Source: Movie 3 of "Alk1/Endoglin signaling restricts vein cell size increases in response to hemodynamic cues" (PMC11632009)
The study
The authors image the main artery (dorsal aorta) and main vein (posterior cardinal vein) in living zebrafish embryos, measure vessel diameters and endothelial cell shapes, and test the roles of blood flow and of the BMP pathway components Endoglin and Alk1.

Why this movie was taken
It belongs to a time-lapse set comparing tail artery and vein in wildtype and endoglin (eng mu130) mutant embryos, in anterior and posterior tail segments. This file appears to show the posterior tail. Genotype is not labelled; file order suggests wildtype, but this is unsure. Single greyscale panel of fluorescent endothelium; the reporter is not stated for this movie, but is probably fli1a:lifeactGFP (actin) with fli1a:nEGFP (nuclei). Confocal stacks of an embryo anaesthetised with tricaine, in agarose at 28.5 °C. 23 frames, printed clock 50 to 72 hpf, so apparently one per hour. Scale bar 20 µm.

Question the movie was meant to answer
Do the diameters of the tail artery and vein change over this period, and if so when and where, for comparison between genotypes?

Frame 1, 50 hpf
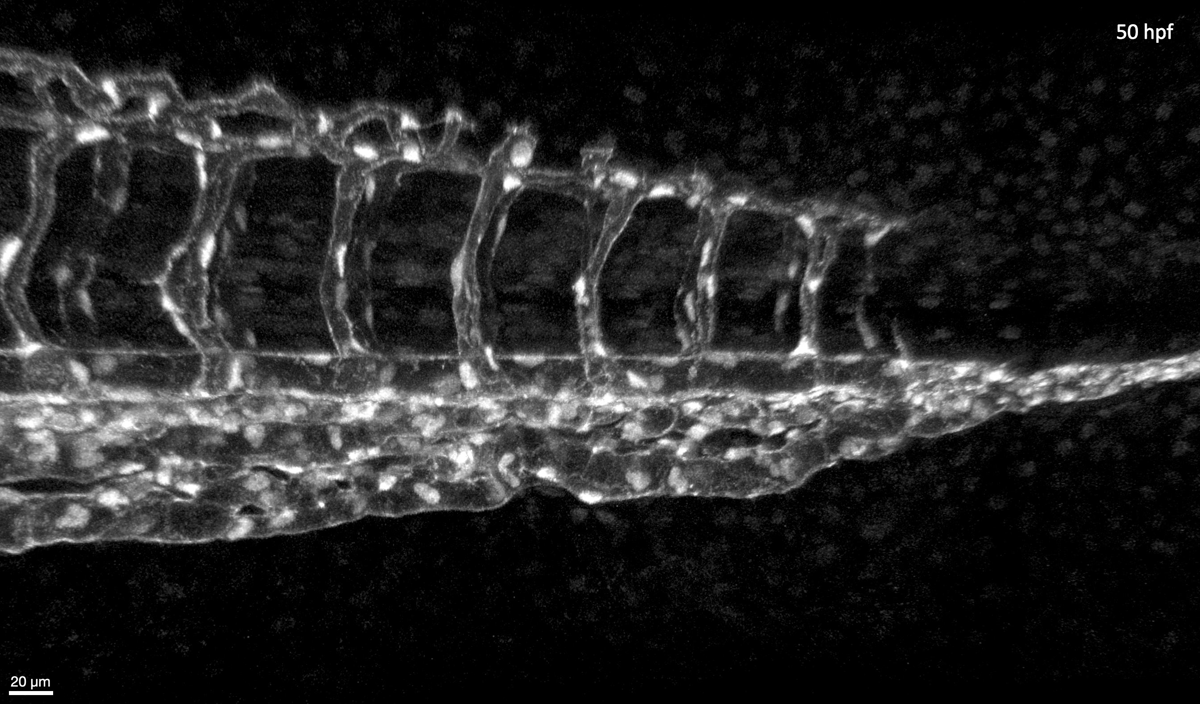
The tail circulation is a loop: the caudal artery, continuing the dorsal aorta, carries blood toward the tail tip, and the vein beneath returns it. Intersegmental vessels climb between the somites to the paired dorsal longitudinal vessels. Endothelial cells line all of these, and a vessel's calibre depends on how many cells surround its lumen and on their size and shape. They sense flow, and Alk1, with its co-receptor Endoglin, is known to couple BMP signalling to that response. In earlier work, endoglin loss left endothelial cells enlarged and the aorta too wide (PMC11392406). The series asks whether artery and vein change calibre, and when and where.

At 50 hpf the network is already laid out. The artery is a single straight tube, roughly 15–17 µm wide, with sparse nuclei along its walls. The vein is still a plexus of interconnected channels divided by endothelial bridges; some of its crowded nuclei may belong to blood progenitors, which settle here around this age. Most intersegmental vessels show paired walls, suggesting open lumens. At mid-tail, several have walls that already cross the artery toward the vein's roof, so arterial and venous links may both exist, or overlap in projection. The hindmost are thin and the dorsal vessel carries short sprouts, so the tail end is less mature. Most blood cells are unlabelled, so flow is inferred, and genotype cannot be read from this frame.

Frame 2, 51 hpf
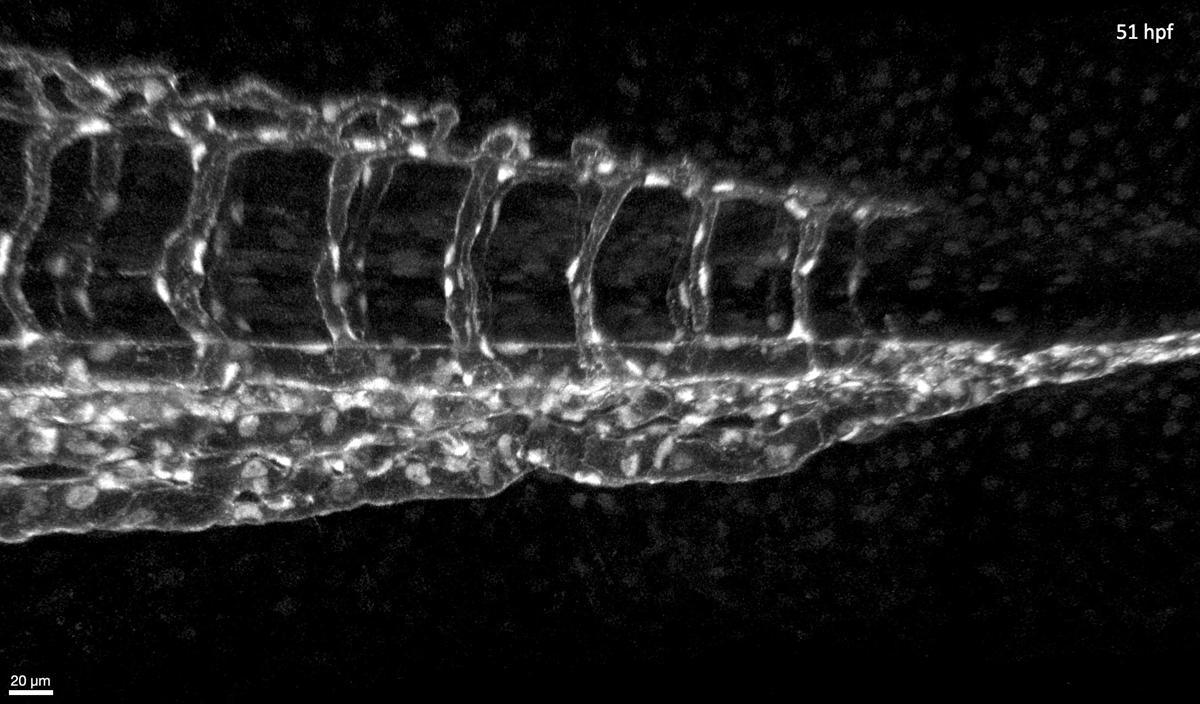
The least mature end of the network is still being built, while the two main vessels hold their calibre. Endothelial cells at the tip of the dorsal longitudinal vessel push toward the tail end: the faint process beyond the hindmost nucleus is roughly 10 µm longer. Just ahead of them, the sprouts standing off this vessel now curve into small arches, as if their tips are bending back to find a neighbour, though fusion can't be confirmed here.

Below, the hindmost intersegmental vessel carries its bright cell body, probably a nucleus, farther from the artery, trailing a thin strand, which suggests dorsal migration. The short arterial sprout behind it is only a stub now; it has probably retracted, although a shift in depth could hide its tip.

The artery remains about 17 µm wide and the venous outline keeps its shape, including the notch in its floor. The tail shifted slightly as a whole, so that displacement isn't remodelling.

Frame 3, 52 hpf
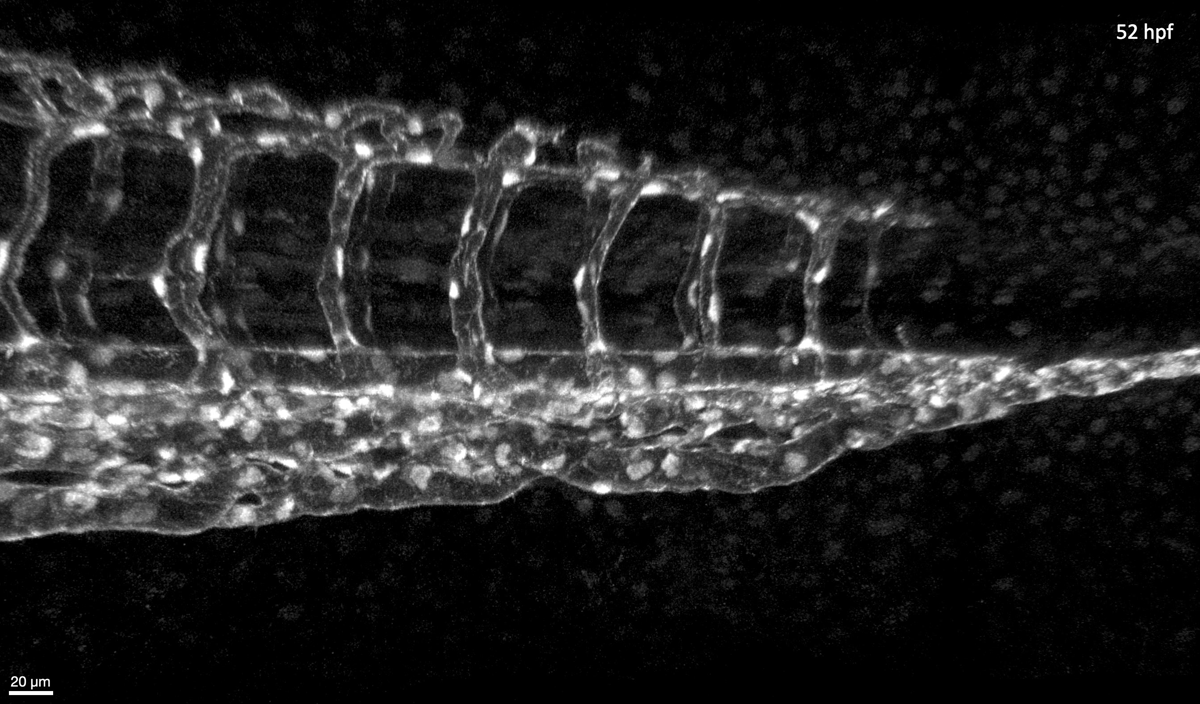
Sprouting at the tail end continues in bursts rather than as steady growth. The nucleus of the hindmost intersegmental vessel sits about 10 µm higher above the artery, supporting dorsal migration of that cell, and the strand below it is still thin, with no visible lumen. The arterial sprout behind it, reduced to a stub an hour ago, is brighter and a few micrometres longer, so the earlier retraction, if real, was temporary. Endothelial sprouts commonly extend and withdraw before anchoring. Once the tail's drift is discounted, the dorsal vessel's leading process hardly advances, while the nucleus behind it moves slightly closer to the tip.

In the venous plexus, the small dark gap ringed by endothelium near the floor is an old space between channels, in place since 50 hpf, not a new pillar. Farther back, another slit between upper and lower channels begins to widen, as if the endothelium around it is shifting. The artery stays about 16–17 µm wide and the outer venous outline is unchanged within error over this hour.

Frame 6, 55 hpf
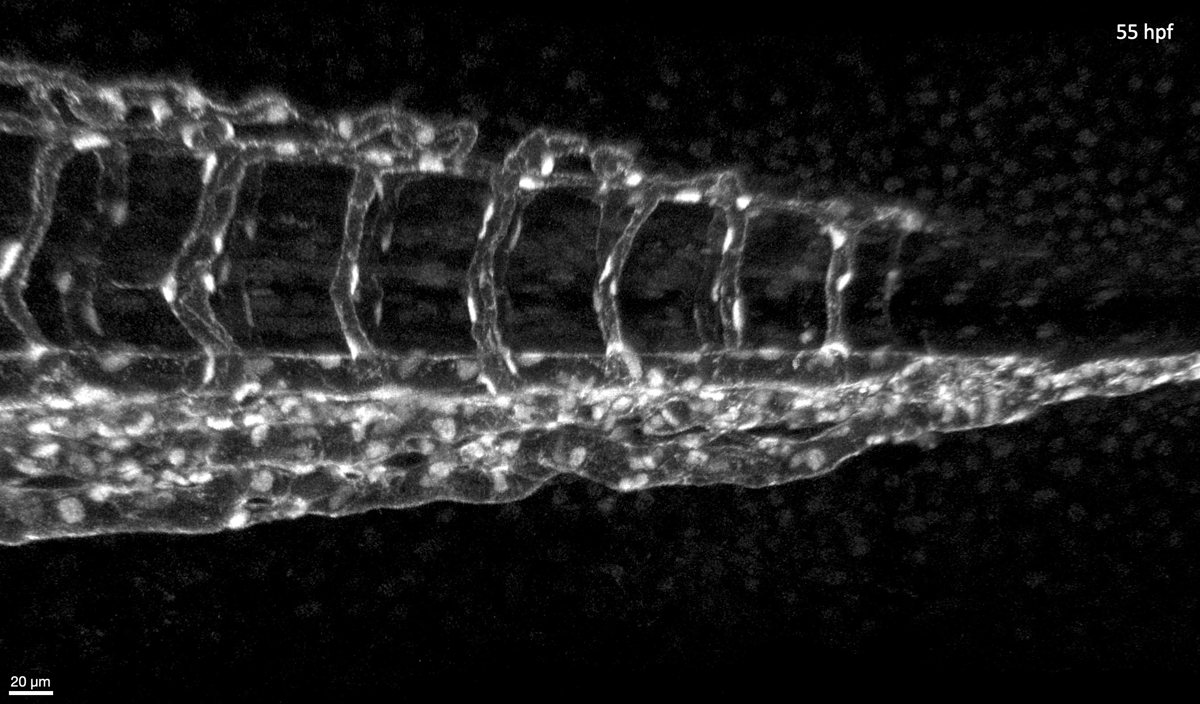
The dorsal vessel is gaining a second channel by anastomosis. The endothelial bulge behind one intersegmental vessel sends a short process tailward, which reaches the neighbouring bulge by 53 hpf. The bridge persists and encloses an avascular gap, strengthening the earlier fusion idea, though lumen continuity is unproven.

The venous plexus is already contracting: the depth from arterial roof to venous floor falls by about 3 µm, in every segment between intersegmental vessels, while the artery still measures about 15–16 µm. The small gap near the floor narrows as the slit farther back rounds into a dark oval, so cells are probably rearranging around the old spaces. In wildtype embryos, ventral channels of this plexus rearrange into one caudal vein by about 60 hpf (PMC8318303).

One mid-tail intersegmental base now has a bright, elongated cell body spanning the artery toward the vein. Its anterior neighbour keeps the crossing walls it had at 50 hpf. In the trunk, secondary venous sprouts form temporary three-way links between aorta, intersegmental vessel and vein (PMC6737902); these bases could be such links, or overlap in projection.

At the tail end, the dorsal vessel's leading process shortens while its nucleus stays close behind, so advance has paused. Posterior vessels shift more than anterior ones, suggesting slight tail elongation rather than simple drift.

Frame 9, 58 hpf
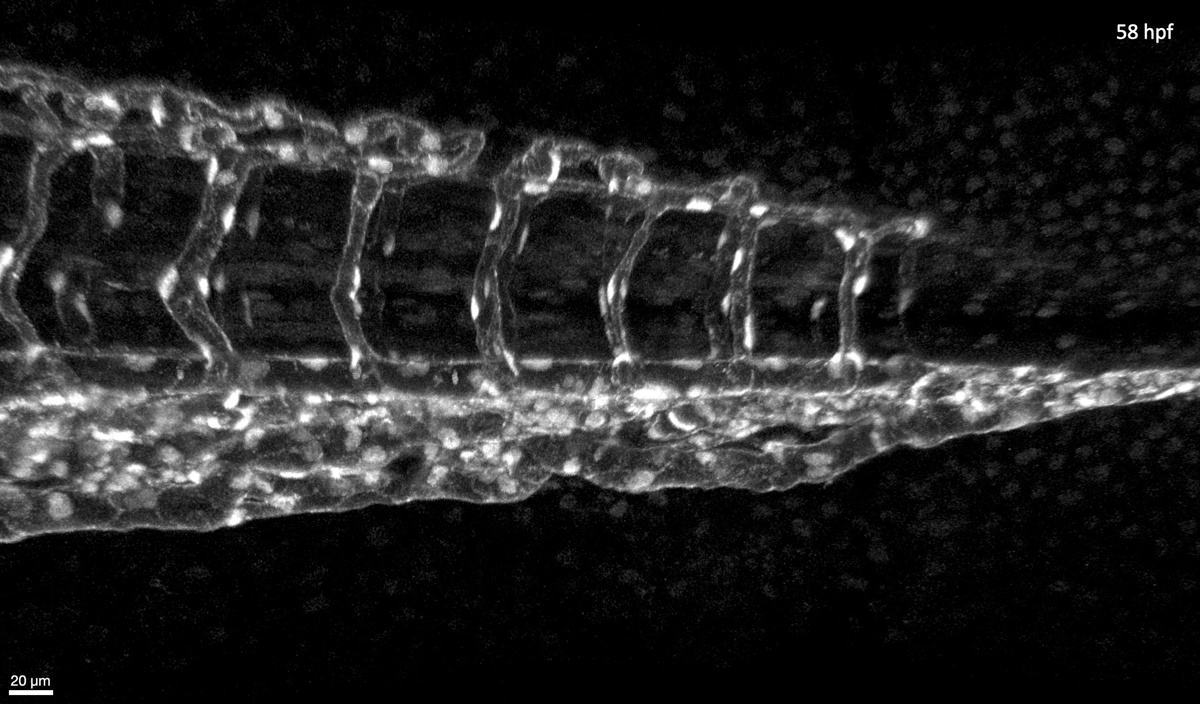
The tail-end turn, where the artery feeds back into the vein, is opening. At 55 hpf this was a dense endothelial mesh. By 58 hpf darker spaces have opened within it, beneath the rounded arterial end and along the ventral channel. Small channels are probably inflating or merging into fewer, clearer paths, although cells leaving the mesh would look similar.

Along the segment the vein keeps shrinking: the depth from arterial roof to venous floor loses another 2–3 µm on average. The artery is about 15–16 µm anteriorly but nearer 13 µm toward the tail end, so its narrowing may start there.

Just anterior to the turn, the base of the penultimate intersegmental vessel changes from a single bright cap to two bright feet straddling a rounded opening, with a faint wall curving across the artery to the vein's roof. Thin walls crossed here at 50 hpf too, so the junction is probably reshaping around an existing path rather than making a new venous link, and projection still cannot separate these.

The hindmost intersegmental vessel shows paired walls dorsally, perhaps starting a lumen, but its nucleus no longer climbs and lies slightly lower. The arterial spur behind it has disappeared, and the dorsal vessel's tip has not advanced.

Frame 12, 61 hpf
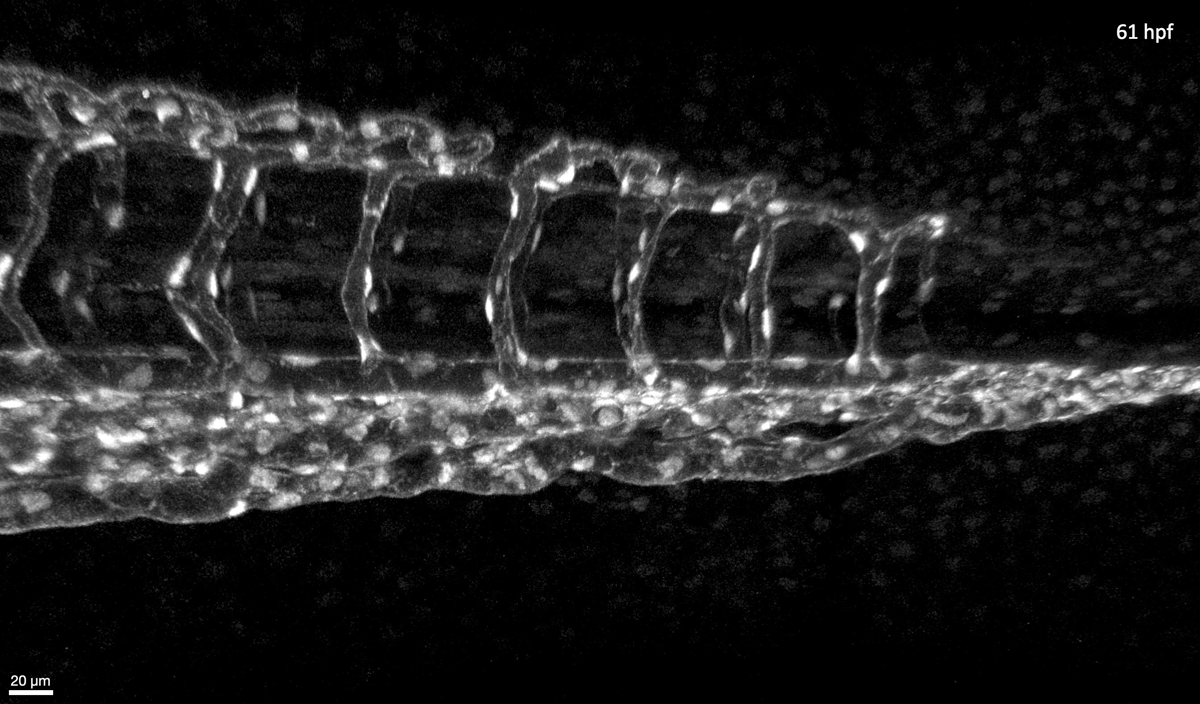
Both main vessels are narrowing. The depth from arterial roof to venous floor falls by about 4–5 µm on average, in every segment between intersegmental vessels, the largest loss being close to the tail-end turn. The artery holds about 15–16 µm anteriorly but measures about 11–13 µm in the tailward half. Loss of venous depth is therefore mostly shrinkage of the plexus, with endothelial cells probably consolidating its channels.

One mid-tail intersegmental base is remodelling. Its bright cap on the arterial roof breaks up by 59 hpf; bright cells or actin-rich junctions then span the artery, and by 61 hpf the base narrows to a bright point at the vein's roof. A shift toward venous connection would fit, but the fainter vessel of the other body side converges on the same base, so some of this may be overlap. The anterior neighbour has had walls and a bright cell reaching the vein's roof since 50 hpf, so its link is not new. Neither proves that blood drains there.

Farther tailward, the penultimate vessel keeps its two bright feet on the artery. The dark space near the tail-end turn persists, making a passing fluctuation unlikely. The dorsal tip moves about 7 µm, but nearby vessels move as far, which suggests tail elongation rather than migration.

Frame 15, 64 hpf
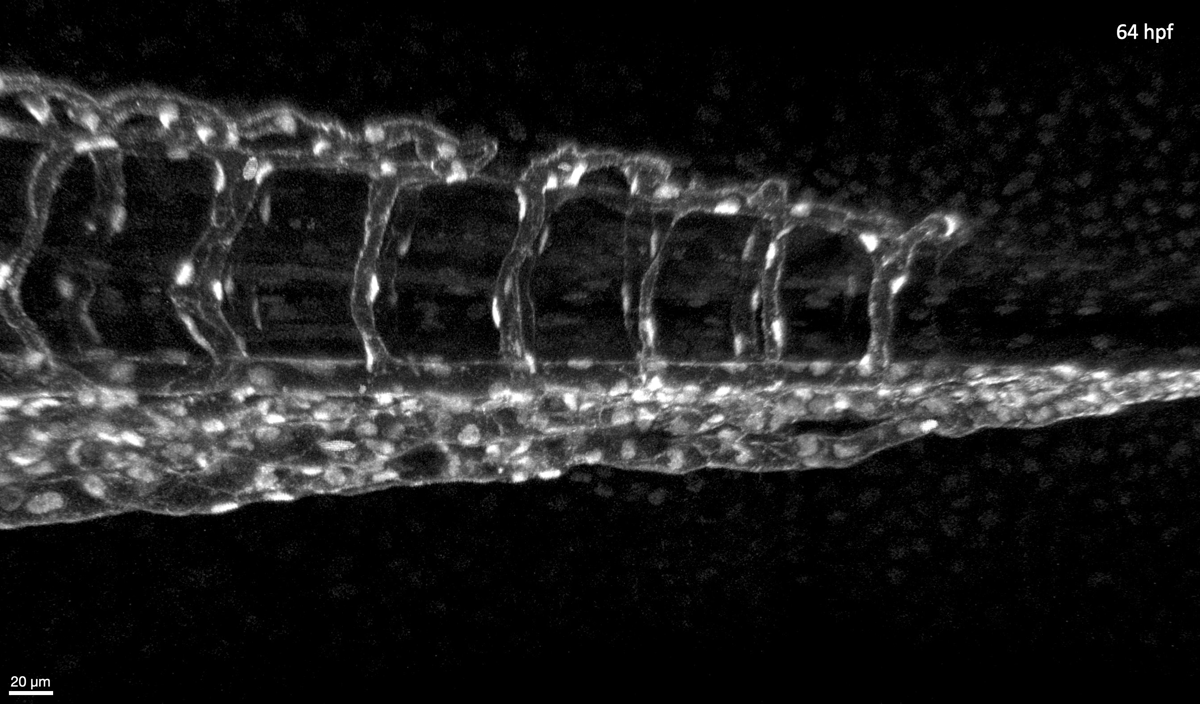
The vein's narrowing continues at about 1.5 µm per hour. Its floor rises toward the artery in every segment and its scalloped bulges flatten, so the depth from arterial roof to venous floor falls by a further 3–6 µm. Intersegmental height stays the same, which argues against tail rotation. The artery is now about 13–14 µm anteriorly and 10–11 µm tailward. In wildtype trunk aorta, endothelial cells elongate along the flow and reduce the diameter at this age (PMC11392406); cell outlines can't be read here.

In the remodelling mid-tail intersegmental vessel, the lower of two nuclei already separate at 61 hpf moves about 25 µm down toward the artery, leaving the upper one behind. This is migration rather than division. In trunk vessels, arterial endothelial cells tend to move ventrally and venous ones dorsally (PMC6737902), so the movement does not favour venous conversion, although the base keeps its bright foot on the vein's roof. The shaft above the moving cell is thinning. Its anterior neighbour now ends mainly at the artery.

The penultimate vessel loses its brighter hind foot and its base tightens. Between 62 and 63 hpf the cell body of the hindmost vessel disappears from its shaft as a bright body appears at the dorsal tip, leaving a thin strand. That suggests pruning, with the cell joining the tip; a nearby deep strand dims too, so a focal shift may contribute.

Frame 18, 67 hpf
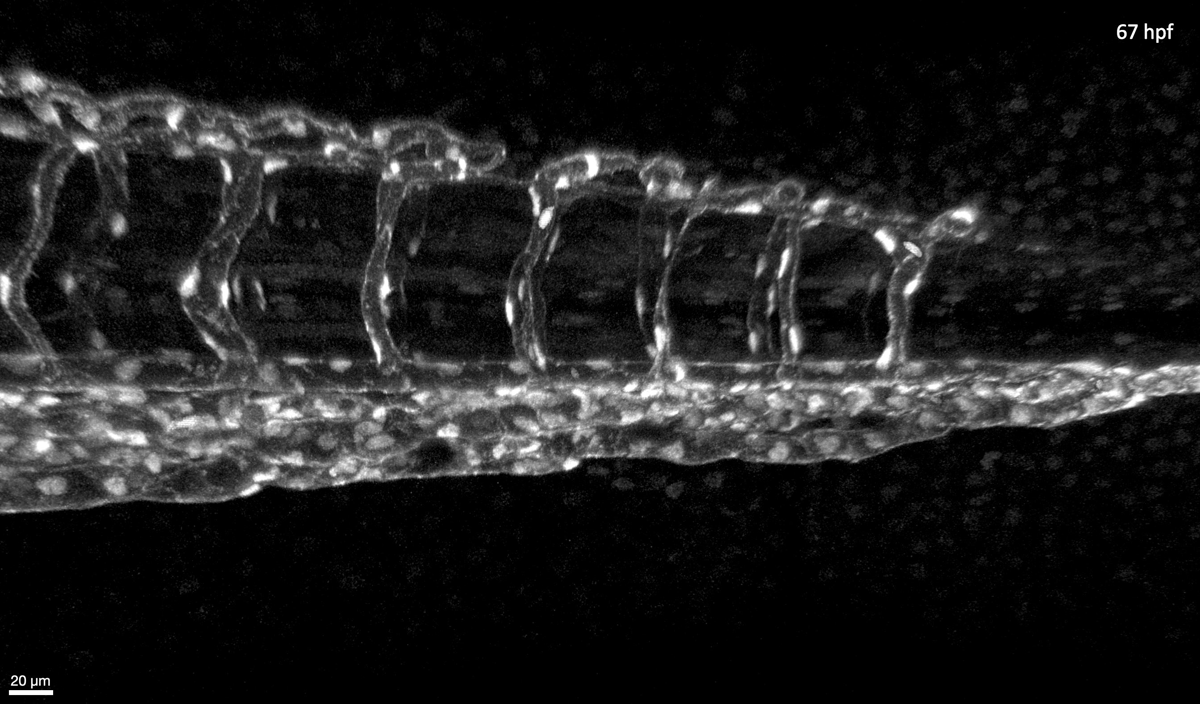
The vein continues to narrow along the whole segment. The depth from arterial roof to venous floor falls by another 3–4 µm on average, 4–5 µm anteriorly and about 2 µm at the tail end. The dark slit between channels near the tail-end turn also shrinks. Endothelial cells are probably drawing the plexus channels together, though loss of resident blood progenitors could contribute. The artery narrows with it, to about 12–14 µm anteriorly and 9–10 µm tailward.

The hinder mid-tail intersegmental vessel rewires further. A bright cell body settles across the artery, and by 66 hpf the base forks into two limbs reaching the venous roof, while the upper shaft thins toward a single strand. Its lumen has perhaps partly collapsed as its cells move down toward the base. One limb may belong to the vessel of the other body side, which meets the artery at the same place. The next vessel tailward shows paired walls crossing the artery, but it had them at 61 hpf, so this is no new link.

In place of the hindmost vessel only a very thin strand remains, fading in and out, with no cell body on it. That favours a remnant of pruning over simple defocus.

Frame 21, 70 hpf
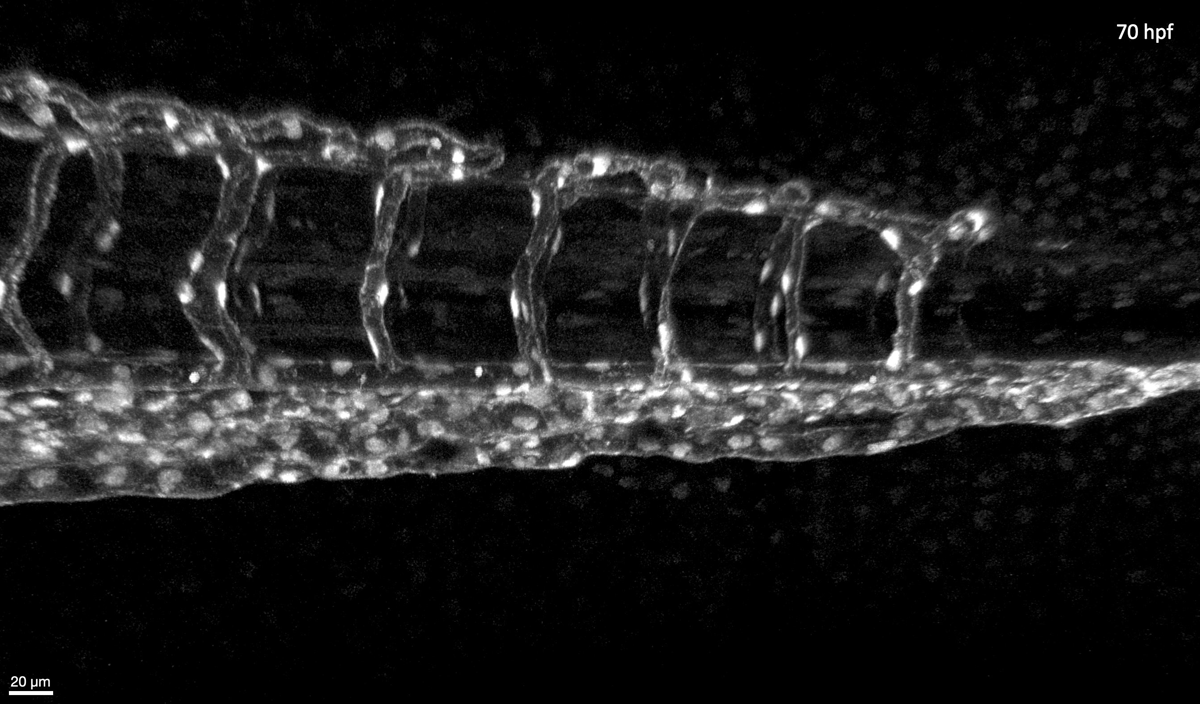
Endothelial cells in the anterior part of this segment are probably dividing. On the bend of one broad intersegmental vessel, a single bright nucleus lengthens by 68 hpf, looks irregular at 69, and by 70 is two smaller bodies about 15 µm apart along the wall. A deeper vessel beside it also shows a two-lobed nucleus. Overlapping nuclei sliding apart could mimic either event, but the sequence on the broad vessel favours mitosis, which would add cells without obvious change in calibre here.

The vein's narrowing goes on at about 1 µm per hour and is not local: the depth from arterial roof to venous floor falls 2–4 µm in every segment. The artery loses about half a micrometre, to roughly 9 µm tailward and 11–13 µm anteriorly.

The forked base of the hinder mid-tail vessel and its thin shaft persist. Its anterior neighbour's foot again reaches the venous roof, helped by the shorter distance across the narrowed artery, so its drainage remains unsettled. The faint strand in place of the hindmost vessel is clearer from 68 to 70 hpf, in the same position and still without a cell body. It is probably a remnant left by pruning rather than a new sprout.

